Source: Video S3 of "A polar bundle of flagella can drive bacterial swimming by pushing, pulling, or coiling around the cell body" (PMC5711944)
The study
The authors film the flagella of the soil bacterium Pseudomonas putida, which carries a tuft of several helical flagella at one cell pole, with high-speed fluorescence microscopy, to learn how the flagella are arranged and move during swimming.

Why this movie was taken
It is one of a set of example recordings of individual cells near the microscope cover slip. Strain KT2440 FliC S267C has a cysteine in its flagellin, so the filaments can be stained with Alexa 488 C5-maleimide (shown as grey levels; bright is dye). The cell body is often faintly stained too. Wide-field imaging with blue LED excitation; single panel, cropped in space and time around a swimmer. The first and last frames show only noisy background with no obvious cell. No drug or other treatment is mentioned. Frame interval, magnification and scale are not given for this movie (the camera ran at 100 frames per second at full field, faster with a smaller field); no clock or scale bar is printed.

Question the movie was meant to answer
Where do the flagella lie relative to the cell body and its direction of travel, and do their arrangement or the cell's movement change during the recording?

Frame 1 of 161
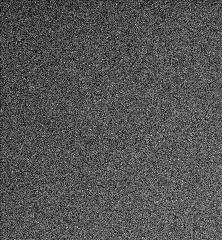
Pseudomonas putida swims with a tuft of helical flagella anchored at one pole of its rod-shaped body. Each filament is a polymer of flagellin (FliC), joined through a flexible hook to a rotary motor in the cell envelope that is powered by ion flow across the inner membrane. When the motors turn together, the filaments can rotate as one bundle, and the helix converts torque into thrust while the body counter-rotates. In polarly flagellated bacteria generally, reversing the motors can switch the bundle from pushing to pulling, and in some species the filaments wrap around the body instead. The S267C cysteine lets the maleimide dye attach along the filament, so the helix itself can be followed, with the often faintly stained body showing which end leads. The recording can therefore test whether the tuft trails, leads or surrounds the cell, and whether a change in that arrangement accompanies a change in speed or direction.

At this moment no swimmer can be identified: neither a helical filament nor a cell body stands out from the noise. The cell is probably still outside the cropped field or too far from the focal plane near the cover slip, so its flagellar arrangement and motor state are unknown.

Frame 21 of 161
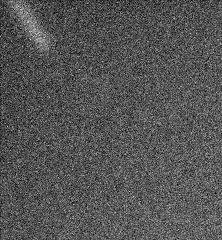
The bacterium has now swum into view, moving lengthwise along a nearly straight path with its long axis aligned to its travel. Its leading end first appears around frame 8 and advances at a roughly steady pace, with no pause or reversal. This directed progress is what sustained motor rotation would produce; diffusion would make a rod jitter and turn instead. The motors are therefore probably driving the tuft in one direction throughout.

Which part of the cell leads is still unclear. The leading segment is a broad, blunt, fairly even band of dye, with no helical waves resolved and no distinct filament projecting ahead of it. That could be a stained body pushed by a tuft still outside the field, a body with filaments wrapped around it, or a rotating bundle blurred by defocus and exposure. The absence of a visible filament in front weakly favours pushing or wrapping over pulling, but the rear of the cell must enter before these can be separated.

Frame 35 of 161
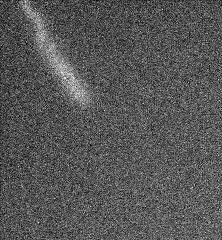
The bacterium keeps swimming forward at a roughly steady pace, and the part now entering behind its leading segment is narrower and slightly sinuous. This is probably the helical flagellar tuft: by frames 33 to 35 the trailing dye tapers and bends gently from side to side, while the front stays broad, blunt and brighter. A rigid rod-shaped body would not undulate like this, whereas a rotating helix seen in projection would.

Dye trailing the cell, with no filament ahead of it, makes pulling less likely. The simplest reading is a body pushed by a rear bundle. However, filaments anchored at the front pole and wrapped back around the body could also extend past its rear, and would account for the strongly labelled front. The body's outline and the anchoring pole are not resolved, so pushing and wrapping both remain possible. Nothing indicates a motor reversal, since the cell neither stops nor turns.

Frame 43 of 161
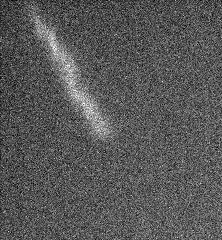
The bacterium keeps swimming forward while its front part wobbles, as expected when a rotating flagellar bundle makes the body counter-rotate. The leading segment stays fairly straight but swings alternately to either side of the travel line, and by frames 40 and 42 it meets the sinuous trailing part at a shallow bend. A stiff rod tilted against its bundle's axis and turning about the swimming direction would look like this in projection. The swings recur within a frame or two, so undersampling may hide the true rotation rate.

The trailing dye changes its bends between frames and now tapers to a faint end almost wholly inside the field, so the tuft or its tips extend well behind the front. This modestly strengthens the reading of a body pushed by a rear bundle. However, the body outline is still unresolved, and filaments wrapped from the front pole could also produce a wavy tail. Progress stays steady, with no sign of reversal.

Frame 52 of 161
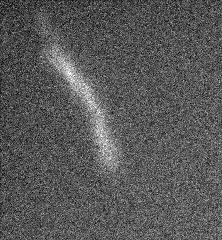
The bacterium keeps swimming forward at a roughly steady pace, and its front segment still swings from side to side, as expected if a rotating bundle and a counter-rotating body share an axis imperfectly. The front lies to one side at frames 45, 48–49 and 52 and to the other at 46–47 and 50–51, so this is a recurring wobble and the path does not turn.

The front segment is probably the rigid cell body, with the tuft anchored at its rear pole. In the strongly bent views (frames 45, 48, 49 and 52) the bend comes at nearly the same distance behind the tip, and the part ahead of it stays straight and of even width. A rod hinged to its bundle through flexible hooks would bend at that one place, whereas an arc of a rotating helix would bend at a place that shifts as it turns.

Behind the bright segment, a much thinner, fainter tail has become distinct, probably a few filaments or bundle tips. All of this favours a rear bundle pushing the body. A pulling bundle in front is unlikely, because no filament extends ahead of the blunt tip; filaments wrapped closely around the body are less likely but not excluded here. Nothing suggests a motor reversal.

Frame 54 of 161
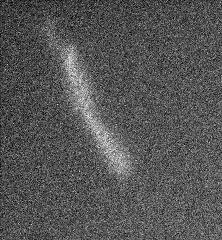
The bacterium keeps advancing by about the same small step per frame while its bent labelled segment rotates about the swimming axis. At frame 52 this segment bows to one side, at frame 53 it is nearly straight overall, and by frame 54 it bows to the other side. A bent object turned roughly half a revolution would look like this in projection, although extra whole turns between frames cannot be excluded. The reversed curvature is therefore probably rotation and not steering or a motor reversal, since the path and direction of travel do not change.

At frame 53 the rear half of the bright segment shows short, stepped bends, which suggests helical filaments there, while the front half stays smoother and straighter. This modestly favours a rear bundle pushing a body in front, but filaments wrapped around the body could also produce stepped dye. The thin tail still follows behind, joined at a slight kink, so some filament ends probably reach past the main bundle.

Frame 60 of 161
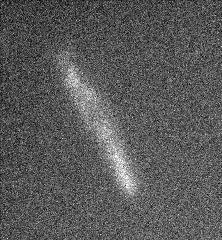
The bacterium keeps swimming forward in small, similar steps, and its labelled part changes shape from frame to frame without changing course, so sustained motor rotation remains the likeliest explanation. It bows to one side at frames 54, 57 and 58 and to the other at 55 and 60, which extends the earlier rotation reading.

The front segment is broad and diffuse in frame 58, then slim again at 59 and 60. A one-frame broadening like this fits a stiff, tilted body that swings during the exposure or dips out of focus, so it does not argue against a plain body in front of a rear bundle.

The part that changes more is the tuft. At frame 60 the stretch behind the body is roughly 1.4 times as wide as it was through most of the run, while the body stays slim. The bundle may therefore be starting to loosen, although a rotated view of the helix could also look wider in a single frame. The cell is still advancing, so the motors have not clearly stopped.

The thin tail is fainter and shorter by frame 60, probably because it has left the focal plane; filament loss or retraction cannot be inferred.

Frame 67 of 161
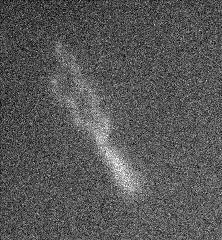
The bacterium has stopped advancing and its flagellar bundle is coming apart, the first clear change in its swimming. The front tip, which had moved on in steady steps, barely shifts after about frame 61. The labelled part then bends at a narrow waist (frame 62), its rear widens at 63, and by 65 to 67 the rear has opened into two wavy strands that meet at that waist.

The bright, straight segment ahead of the waist does not splay, so it is the cell body, with the tuft anchored at its rear pole. It is as slim now as it was while swimming, and no filament has been seen passing along it from the front. The forward run was therefore pushed by a trailing tuft, and filaments wrapped around the body are very unlikely.

The quick side-to-side swing of the body has also died away: its angle now changes by only a few degrees per frame, less than half as much as during the run. A bundle holds together while its motors turn in step, so loss of thrust, wobble and bundling together suggest that most or all motors have stopped or slowed greatly. The strands are probably single filaments or smaller bundles. Backward swimming is not yet visible.

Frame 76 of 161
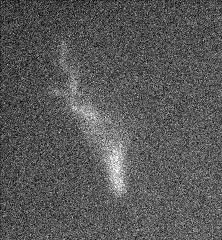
The stalled bacterium is slowly turning on the spot, while its loosened tuft partly draws together again. The bright front segment keeps a similar length but pivots by roughly 25 degrees, mostly around frames 67–69 and again after 73. Its front tip swings sideways without advancing, and the far filament tips stay near the same place. By frames 75–76 it meets the flagella at a sharp bend, which supports a rigid body hinged to a rear tuft through flexible hooks.

This pivot is not the wobble of the run: it drifts mostly one way, usually by a few degrees per frame, and the whole cell looks much alike from one frame to the next. The motors are therefore probably still stopped or turning very slowly, and the body may be turned by uneven forces from a few filaments or by passive rotation.

The two strands remain separate through frame 71, but by 73 their fork lies farther from the body: one continues as a wavy tail and the other is a short side branch. The filaments may be drawing together from their bases, or merely crossing in projection. Backward swimming and wrapping are still not visible.

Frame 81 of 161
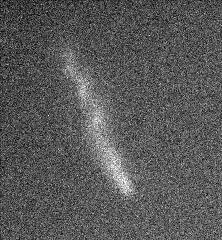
The stalled bacterium is probably gathering its loosened tuft back into one bundle, but it is not yet swimming again. The side strand that still forked off at frames 76–77 lies closer to the main flagellar strand at 78–79, and by 80–81 no separate branch can be made out. Motors regaining a common direction of rotation would draw the filaments together in this way, although one filament could also be hidden behind the others or out of focus.

The cell body keeps its sharp angle to the tuft until about frame 79, then swings back nearly into line with it, mostly between frames 80 and 81. The earlier pivot was therefore not a lasting reorientation. This quick return could be renewed wobble from a rotating bundle, or the body realigning through its flexible hooks.

At frame 81 the tuft shows shallow, stepped bends, consistent with a helical bundle. The body tip moves sideways and the far filament tips shift little, so net travel in either direction is still not visible, and the sense of motor rotation remains unknown.

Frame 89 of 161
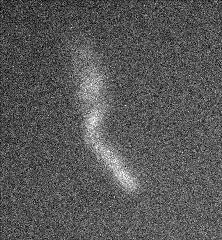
The bacterium's motors are running again, to judge from its body, which now swings fast and repeatedly although the cell makes no clear headway. The body meets the tuft at a marked bend in frames 82, 85 and 89, lies nearly in line with it at 84 and 88, and bends the other way at 86. Its angle changes by more than ten degrees per frame on average, far more than the slow drift of the stall and more than during the forward run. A tilted body counter-rotating against a turning tuft would do this; passive flexing at the hooks would less readily repeat so quickly.

The tuft also reads as a single helix again in one view: at frame 87 it forms a broad zigzag with two bright knots and a thin tail, and no second strand is seen. In other frames, such as 85 and 89, the far part is broader and hazier, probably because the filaments turn in wide arcs, remain loose at their tips or leave focus. The filaments have therefore largely regathered, but the bundle is probably not tight. Without net travel, thrust is probably weak, unsteady or opposed by surface contact, and the rotation sense stays undetermined.

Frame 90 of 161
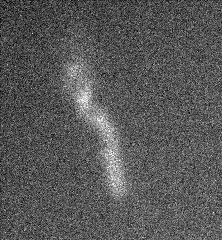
The bacterium's body and tuft are probably still turning against each other, as its front segment swings back once more within a single frame. At frame 89 the body angled sharply away from the tuft, and the cell bowed to one side; by frame 90 the front lies closer to the cell's overall axis, and the region behind it bows the opposite way. About half a turn of a bent body-and-tuft pair would project like this, as it did during the earlier run, although extra whole turns could be missed.

The bright flagellar kink now lies farther from the front tip, and the dye beyond it forms a clearer stepped band, probably another view of the helix. One frame pair cannot show whether a wave is travelling outward, so the direction of thrust remains unknown. The front tip shifts mainly sideways, so there is still no convincing headway or backward run, and the hazy far end suggests the filaments are not tightly bundled or partly out of focus.

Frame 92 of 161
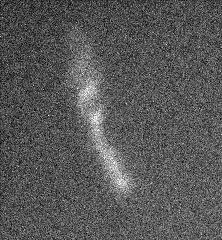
The bacterium's body and tuft are probably still turning against each other. The bend present at frame 90 is almost gone at 91, and by 92 it has returned with the opposite bow, the body again angled away from the tuft. A bent pair making roughly half a turn would pass through that straight view, so the intermediate frame supports rotation over random flexing, although extra whole turns could still be missed.

The tuft at frame 92 shows two offset bright knots in a short zigzag beyond the narrow waist, as successive turns of a flagellar helix would in projection. Beyond them the dye stays broad and faint, so the distal filaments are probably still loose or out of focus.

Neither end of the cell has moved measurably: the body tip and the faint far end of the tuft lie at frame 92 about where they were at 90. The rotation therefore still yields little or no net thrust, and neither a backward run nor a motor reversal is established.

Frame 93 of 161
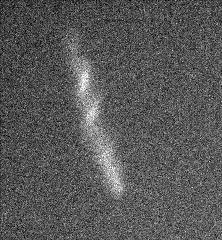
The tuft is probably still rotating, and it now reads as one helix along most of its length. The broad, hazy distal dye of frame 92 has narrowed by frame 93 into a stepped zigzag, with two bright stretches separated by a sideways offset and a fainter segment continuing to the far end. Successive turns of a single bundle would look like this where the filament runs along the line of sight or through focus. The filaments may therefore be drawing together, but a rotated view or a better focal position could produce the same change in one frame.

The body has swung back closer to the tuft's axis, continuing the wobble. Its tip has shifted sideways and by a small step toward the tuft, no more than the wobble itself produces, while the far flagellar end reaches no farther out. There is still no convincing net travel, and the bright stretches cannot be matched between frames well enough to show which way the helix turns.

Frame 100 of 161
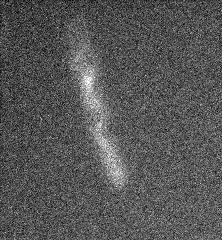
The bacterium is probably starting to move backward, tuft first, while its body and flagella keep rotating against each other. Between frames 93 and 100 the blunt body tip draws back by about a tenth of a body length, with a brief return at 99, and the faint far end of the tuft reaches farther out by about as much. Both ends shifting the same way means translation more than stretching or wobble. The pace is slow, about a quarter of that of the forward run. A tuft leading the body would be pulling it, probably after a motor reversal, but the displacement is still small and the sense of rotation is unseen.

The cell is nearly straight at frames 94, 97 and 99 and kinked at 95 and 100, in similar shapes. That recurrence favours regular rotation, though undersampling could hide its true rate. The knots and zigzag of the tuft reappear at 98 and 100, while its far end stays hazy, so the distal filaments are probably still loose or out of focus.

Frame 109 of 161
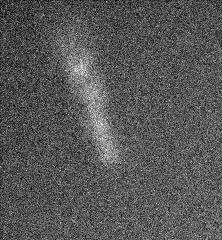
The bacterium is now swimming backward, with its flagellar tuft leading and probably pulling the body. The blunt body tip retreats toward the tuft side through nearly every frame from 100 to 109, by more than a third of a body length, which is well beyond the wobble. It roughly retraces the earlier run, at a little over half its pace. Motors turning the opposite way would reverse thrust without the cell turning around; in P. putida generally, counterclockwise rotation pushes, and clockwise rotation pulls or wraps (PMC9765564). The rotation sense is still not seen directly here.

The body and tuft keep counter-rotating: the cell is kinked at frames 100, 103 and 107, but straighter at 101, 105 and 109. The tuft still extends ahead of the body as a stepped, broader band, and the body is as slim as it was in the stall, so pulling fits better than wrapping.

The far flagellar end does not advance as clearly as the body tip retreats, and the labelled length looks shorter by 109. Tilt or defocus probably hides the distal filaments; folding back along the body would have thickened it, which is not seen.

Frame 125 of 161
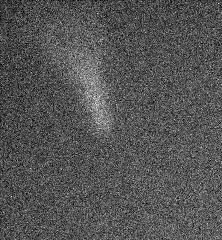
The bacterium is now clearly swimming backward, tuft first, but not evenly. The blunt body tip retreats to about frame 112, then stays nearly in place until 117, and from 118 draws back quickly again. By frame 125 it has moved by about half a body length. The body does not turn around, so the best explanation remains that the motors have reversed and the tuft is pulling, although the rotation sense is still unseen.

The hesitation is not a repeat of the earlier stall. The body keeps swinging about the swimming line throughout, often from one frame to the next: steep at frames 112, 116, 118 and 123, and more tilted at 117 and 119–122. This is what counter-rotation against a turning tuft would produce, so the motors probably kept running while thrust in the image plane briefly fell. Movement out of that plane could also have hidden progress.

The flagella still extend ahead of the body as a broad haze meeting it at a bend or waist (frames 112, 117 and 122), so pulling fits better than wrapping. The haze hides the helix and widens by frame 125, while the body also blurs. The cell is probably leaving the focal plane, tuft foremost, but looser distal filaments could contribute to the widening.

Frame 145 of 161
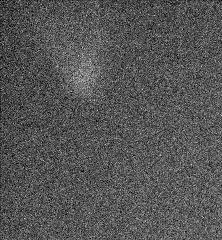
The bacterium keeps swimming backward, tuft first, while probably leaving the focal plane. Its blunt body tip retreats in broadly even steps from frame 125 to 145, with no pause or turn, so the motors probably keep running in the sense they adopted after the stall and the reversed run is sustained.

The body loses its rod-like outline along the way: it is still elongated at frames 132–135, but a short, diffuse patch by 142–145. The dye spreads as it dims, which fits defocus better than bleaching, since bleaching would dim the cell without broadening it. The leading flagellar side blurs first and the body tip stays sharpest until about frame 138, so the cell is probably tilted, with its tuft farther from focus. Foreshortening of a steeply tilted body could add to the shortening.

The faint haze ahead of the body still fits a pulling tuft, but the filaments are unresolved, so these frames cannot themselves exclude wrapping. The body's wobble can no longer be followed reliably.

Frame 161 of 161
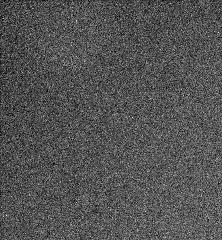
The bacterium probably keeps swimming backward as it leaves the focal plane. The trailing edge of its dye continues to retreat in the same direction from frame 145 to about 156, while the signal broadens into a wide haze that barely rises above the noise by 161. Spreading together with dimming again fits movement away from focus better than bleaching. Body and tuft can no longer be told apart, so these frames show neither how the filaments are arranged nor whether the motors keep their rotation sense to the end.

Across the recording, the best-supported sequence is a forward run pushed by a trailing tuft, a stall in which rotation nearly ceased and the bundle opened into separate strands, a restart with strong wobble but little headway, and a slower backward run with the tuft ahead of the body. The body never turned around, so motor reversal is the likeliest cause, although rotation sense was never seen directly. Wrapping is not needed to explain either run: the body stayed equally slim in the forward run, the stall and the early backward run. Only the late, blurred frames leave it open.

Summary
*Pseudomonas putida* swims by rotating a tuft of helical flagella at one pole; while the motors turn together, the bundle produces thrust and the body counter-rotates. The movie has no clock, so times are frame numbers. The cell came into view around frame 8 and swam steadily, body first, until about frame 61, at roughly 0.07 body lengths per frame. Its body swung from side to side all along, as body and bundle rotation would produce. It then stopped; the swinging almost ceased (61–80), and by frames 65–67 the flagella behind the body had opened into two strands. The body slowly pivoted by about 25 degrees (67–76), and the strands drew together (73–81). Around frames 80–81 fast swinging resumed, so the motors had probably restarted, yet without clear headway until about 93. The cell then moved backward, slowly at first, clearly from 100, tuft leading, at about half its forward speed, with a brief hesitation at 112–117. It continued while defocusing, until the dye nearly vanished by frame 161. The body never turned around, so motor reversal is the likeliest cause, although neither rotation sense nor the switch itself was seen directly.

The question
The movie largely answers it. The change in movement is clear: forward swimming until about frame 61, a stall of 30–40 frames, then backward swimming. The flagellar arrangement also changes, with the tuft splayed at 65–71 and mostly regathered by 81–87. The anchoring pole is clearest in the stall, where two strands meet behind a straight, bright body; during the forward run the cell bends at that same distance behind its tip. The tuft therefore trailed and pushed in the forward run, and led and most probably pulled in the backward run (100–125). The body is equally slim in the forward run, the stall and the early backward run, and never resembles the short, coiled outline of a wrapped cell filmed in the same study. Wrapping is thus very unlikely up to about frame 120; later blur hides the filaments.

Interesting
1. The tuft splits into at least two strands while the body's swinging almost stops (61–80). Loosening probably reports motors stopping, not reversing: in another recording of this study a pushing cell's bundle opens during a stop, and the cell then swims on forward. Whether the motors stop and restart together is unknown. Faster imaging of sparsely labelled filaments, in wild type and chemotaxis-signalling (*cheY*) mutants, could test it.

2. After the restart the body swings more strongly than during either run, but the cell barely moves (82–93). The motors may be turning before the bundle is orderly enough to pull, or thrust may be opposed by the surface. The swinging is clear; active rotation is probable. Imaging at several hundred frames per second, near and far from glass, with paralysed-motor (stator) mutants as controls, would separate rotation from passive flexing.

3. Backward swimming is about half as fast as forward swimming in the image plane, without visible wrapping. *P. putida* is known to alternate between two speeds, and wrapped swimming is slower (PMC9765564), but here the slower run looks like pulling. The speed difference is clear in projection; its cause is a guess, since the cell was also leaving focus and some motion was probably hidden. Three-dimensional tracking of push and pull runs within the same cells could decide.

